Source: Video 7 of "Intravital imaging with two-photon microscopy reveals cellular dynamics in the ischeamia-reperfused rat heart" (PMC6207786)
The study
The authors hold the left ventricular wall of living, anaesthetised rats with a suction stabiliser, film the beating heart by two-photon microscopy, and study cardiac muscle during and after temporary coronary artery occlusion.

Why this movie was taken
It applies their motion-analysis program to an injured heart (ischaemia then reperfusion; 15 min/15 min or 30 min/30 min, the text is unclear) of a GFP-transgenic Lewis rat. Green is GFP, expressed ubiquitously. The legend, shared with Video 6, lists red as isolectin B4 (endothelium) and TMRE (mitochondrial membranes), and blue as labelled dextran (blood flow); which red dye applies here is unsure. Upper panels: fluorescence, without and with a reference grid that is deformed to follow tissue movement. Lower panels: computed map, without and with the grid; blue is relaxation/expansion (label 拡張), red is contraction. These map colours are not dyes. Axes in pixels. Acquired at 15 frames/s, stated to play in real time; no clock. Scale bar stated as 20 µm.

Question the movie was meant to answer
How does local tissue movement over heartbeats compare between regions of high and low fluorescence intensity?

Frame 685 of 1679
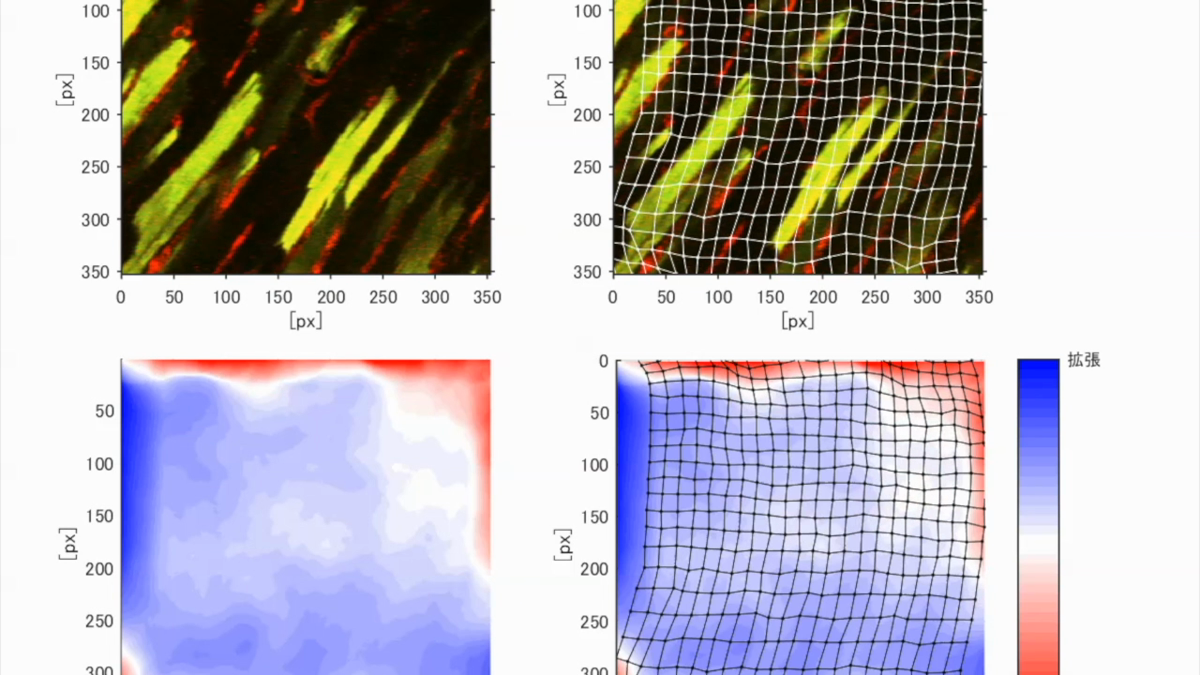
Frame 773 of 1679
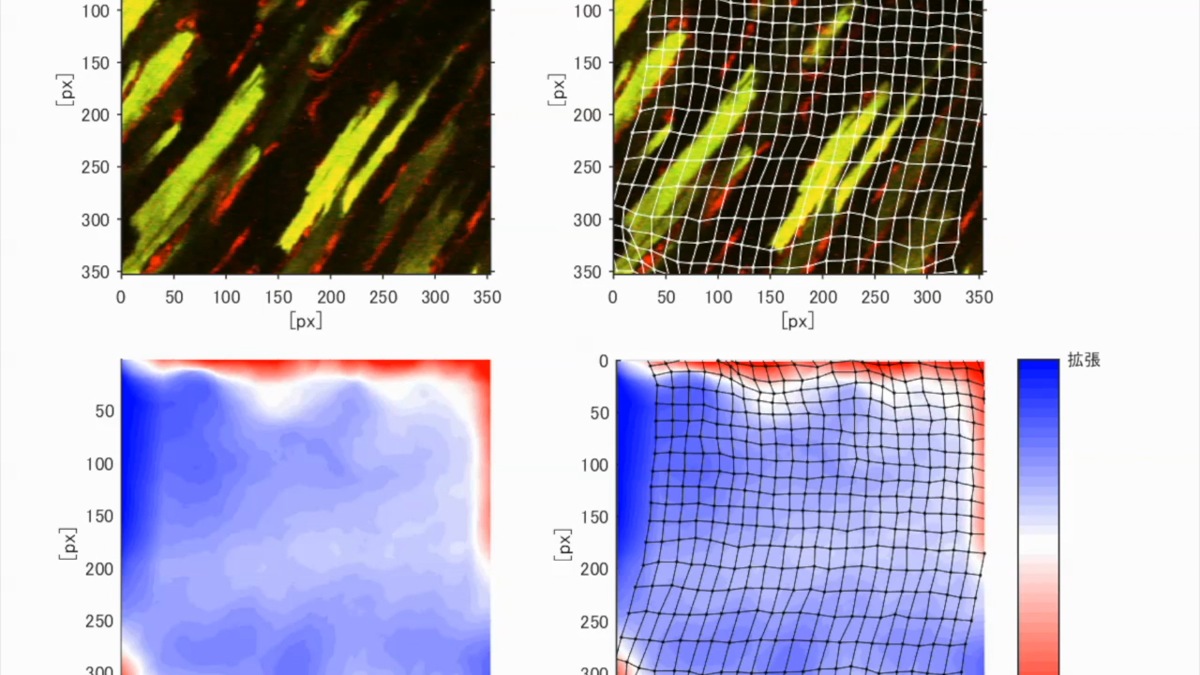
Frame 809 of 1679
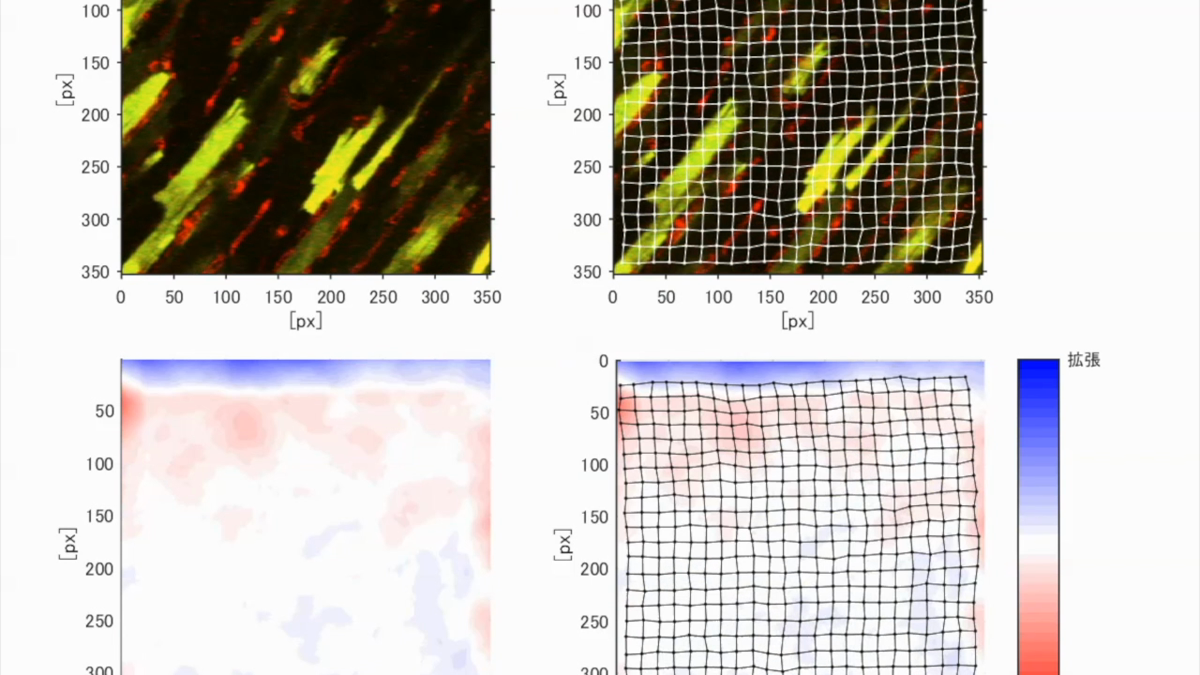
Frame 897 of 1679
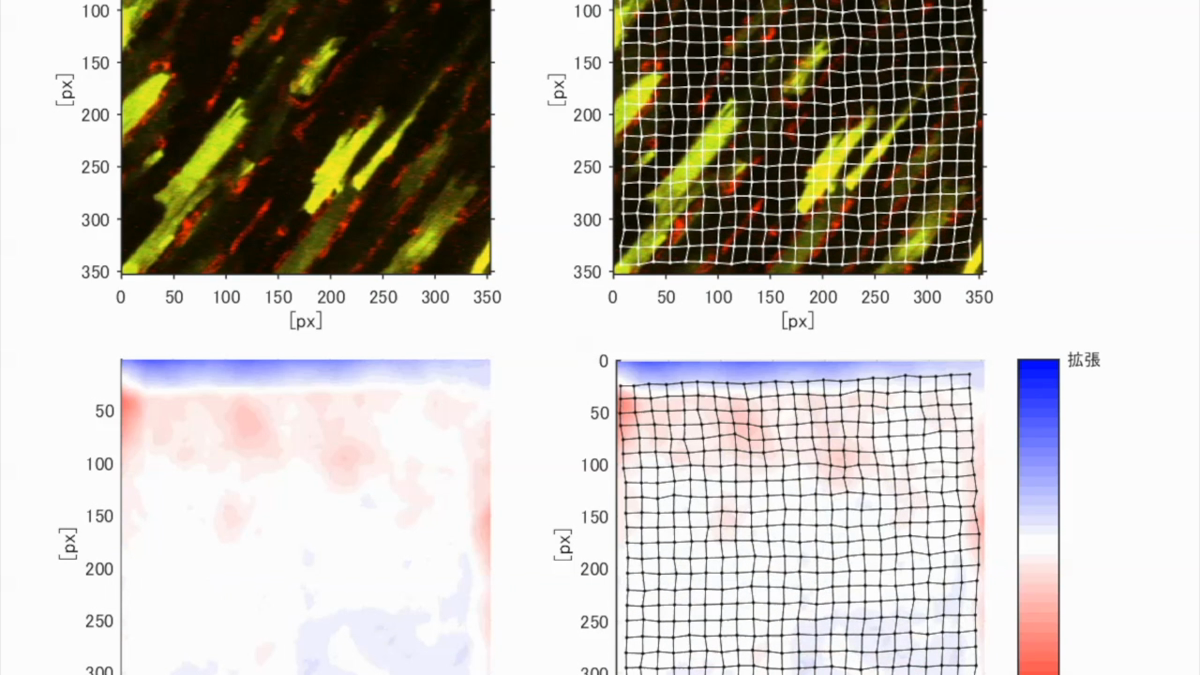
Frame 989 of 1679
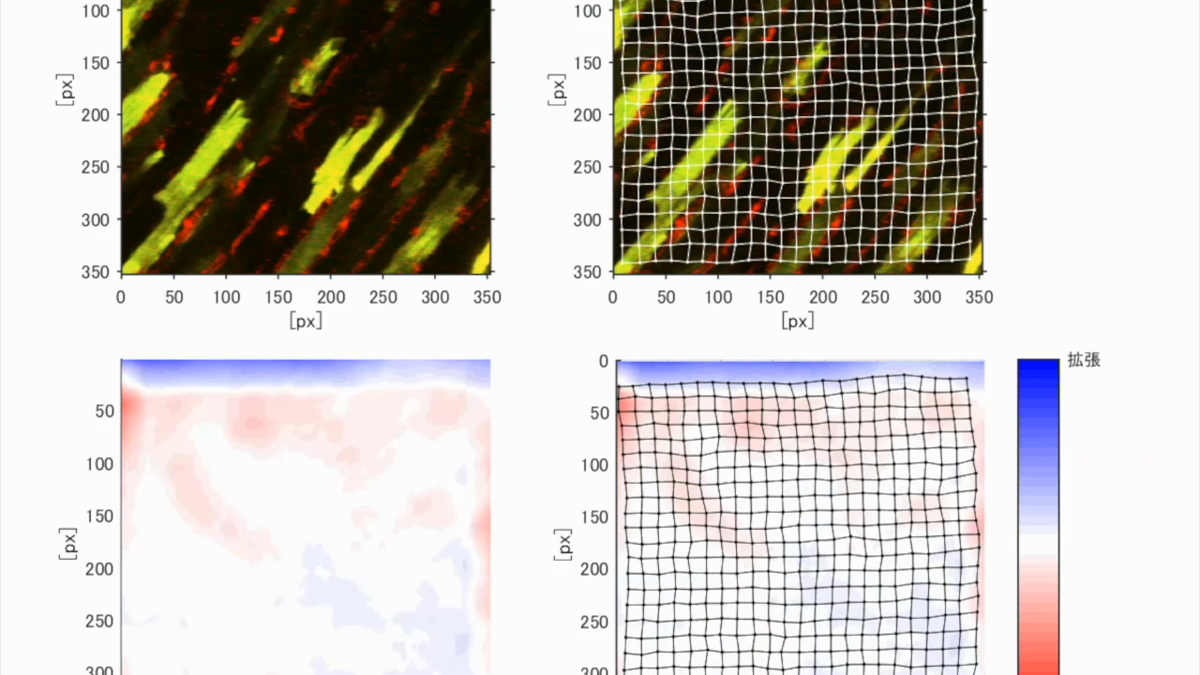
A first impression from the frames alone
A thread-like myocyte end becomes broad only in some large stretches, a sign of motion in depth. At rest the upper half of the narrow bright myocyte tapers to a thin thread (frames 1, 719, 1437). In the large stretches at frames 773, 1053, 1241 and 1517 much of that thread appears as a broad band, while at frame 433 it stays thread-like although the neighbouring cell looks longer. Motion drawn out along the scan can lengthen or slant a profile but should not by itself give a thread extra width. The simplest reading is that the optical plane cuts a thicker part of the same myocyte when the tissue moves in depth. The corner myocyte disappears and the faint lower myocyte dims in several of these images, which fits. Part of the 60-70% lengthening and almost 90% area gain of the central cell could then be newly exposed cell, as well as scan motion. That would turn the profile of a tapered myocyte into a natural gauge of the depth component of the beat.

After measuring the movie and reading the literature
Broadened thread is stretched by scanning, not depth
In a beating rat heart, one heart-muscle cell whose thin end seems to turn broad in some images is mostly the same cell profile drawn out line by line while the tissue moves along with the slow scan, so its apparent width is not a gauge of movement in depth.

The first reader saw a tapered heart-muscle cell whose thin upper end seems to become a broad band in some large stretches, and took it as a sign that the optical plane cuts a thicker part of the cell when tissue moves in depth.

The test that would settle depth, a z-stack of this cell, does not exist in the paper's files that I opened. What can be tested is whether scan motion alone suffices.

The look is real. In 14 of 17 stretched images the narrow cell grows from about 75 rows and 930 px to 109-137 rows and 1,470-1,962 px. Its widest chord along a scan line stays at 17-20 px in 17 of 17, and frame 430 stays thread-like as stated.

Shifting whole rows of the resting picture, one offset per row for all cells, rebuilds the stretched picture with the broad band. Offsets taken only from the left of the field, without this cell, predict its upper-third chord within 1.1 px in 16 of 17 images and its area within 10% in 14 of 17. Returned to tissue rows, the thread lies within the range of 30 resting images in 12 of 17; the other five exceed it by at most 1.1 px, whereas a planted thickening read about twice the resting width. The band is mainly the cell's wider body moved up and steepened. The statement that scan motion cannot add apparent width fails for a slanted, tapering cell. Scan direction and timing are inferred, not known.

Several results go the other way. The left-fitted prediction is too small in 16 of 17 for this cell and 17 of 17 for the central cell, and frames 85, 430 and 520 are poorly explained. Frame 1078 has a thicker thread after correction that I cannot explain. One small faint cell remains brighter and wider in 17 of 17. A lesser depth, tilt or strain component is therefore open.

Companion signs are weak: the mottled cell keeps its brightness once a sideways offset is allowed, and the corner cell is mapped out of the picture in the fitted images.

Video 6, the same field, shows the same lengthening; it is not a second heart.

The paper's Methods name distortion during the scan, and Fig. 3g plots area spikes of bright patches. For the central bright cell, row shift accounts for about 86-97% of the area gain in 14 of 17 images; that this applies to Fig. 3g is inference, as the plot was not reproduced. Reviews describe the artefact. It is an ordinary, known kind of artefact.

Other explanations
1. Depth motion exposing a thicker part of this cell, as main cause: about 6%. Against: material thread width (12 of 17 in the resting range, remainder at most 1.1 px over) and thread brightness ratio 0.94-1.08 in 6 large-stretch images, though 1.11 in frame 430 and 1.26 in frame 1078. For: the systematic shortfall above and the small excesses in five images.
Companion signs: in the 7 stretched images fitted in a check, rows below rest row 220-224 are mapped outside the picture, which removes the corner cell and most of the lower mottled cell. Its upper part reads 0.72-0.89 before, and 0.99-1.04 after, allowing a 5-9 px sideways offset. Part of a corner cell and the scale bar are still visible in frame 433, so the mapping of the lowest rows is not exact.
2. Real in-plane deformation as main cause: about 4%. Against: stretch follows image rows across cells. For, as a lesser part: sideways offsets differ between cells by up to 13 px (-4 to +9, frame 430).
3. The authors' alignment: displayed frames are shifted and rotated and the scale bar tilts, but Video 6 shows the same lengthening. Not the cause.

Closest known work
PMC6207786 (source, opened in passages): names scan-period distortion; no test of how much it adds to patch area was found.
PMC4428079 (nearest, opened in passages): review of cardiac intravital microscopy; point-by-point acquisition causes in-frame distortion, residual axial motion always remains. Same mechanism; different images.
PMC7187339 (opened in passages): intraframe raster artefacts and line-by-line corrections. Same remedy; review.
PMC6079295 (opened in passages): beating mouse heart, out-of-plane motion 3.9 +/- 4.7 µm with heartbeat, 9.5 +/- 3.8 µm with breathing, from gated 3D data. Depth motion already measured by a better route.
PMC6201912 (title/abstract in search only): raster warp and strip registration, retina.
Left as new: only the row-by-row account of this particular movie.

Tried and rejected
Depth dimming of the mottled cell: gone once a sideways offset was allowed. Corner cell as depth sign: mapped outside the picture, though frame 433 shows part of it. Authors' alignment as cause: Video 6 shows the same.
Weak points: frame 430 fits poorly (rms 22.8). Frame 1078, a secondary stretch outside the 17, reads 8.0 and 6.4 px in thread rows 85-115 against 0.5 and 2.1 at rest, and thread ratio 1.26; unresolved, poor fit or real. Video 6: height-area correlation 0.73, height-chord -0.16 over 364 images, but some are wrongly segmented (99th-percentile chord 29). 16 Video 6 images were row-fitted, some near-duplicates; 8 show 40 or more stretched rows, and frames 1029 and 1033 fit badly (rms 38 to 23).

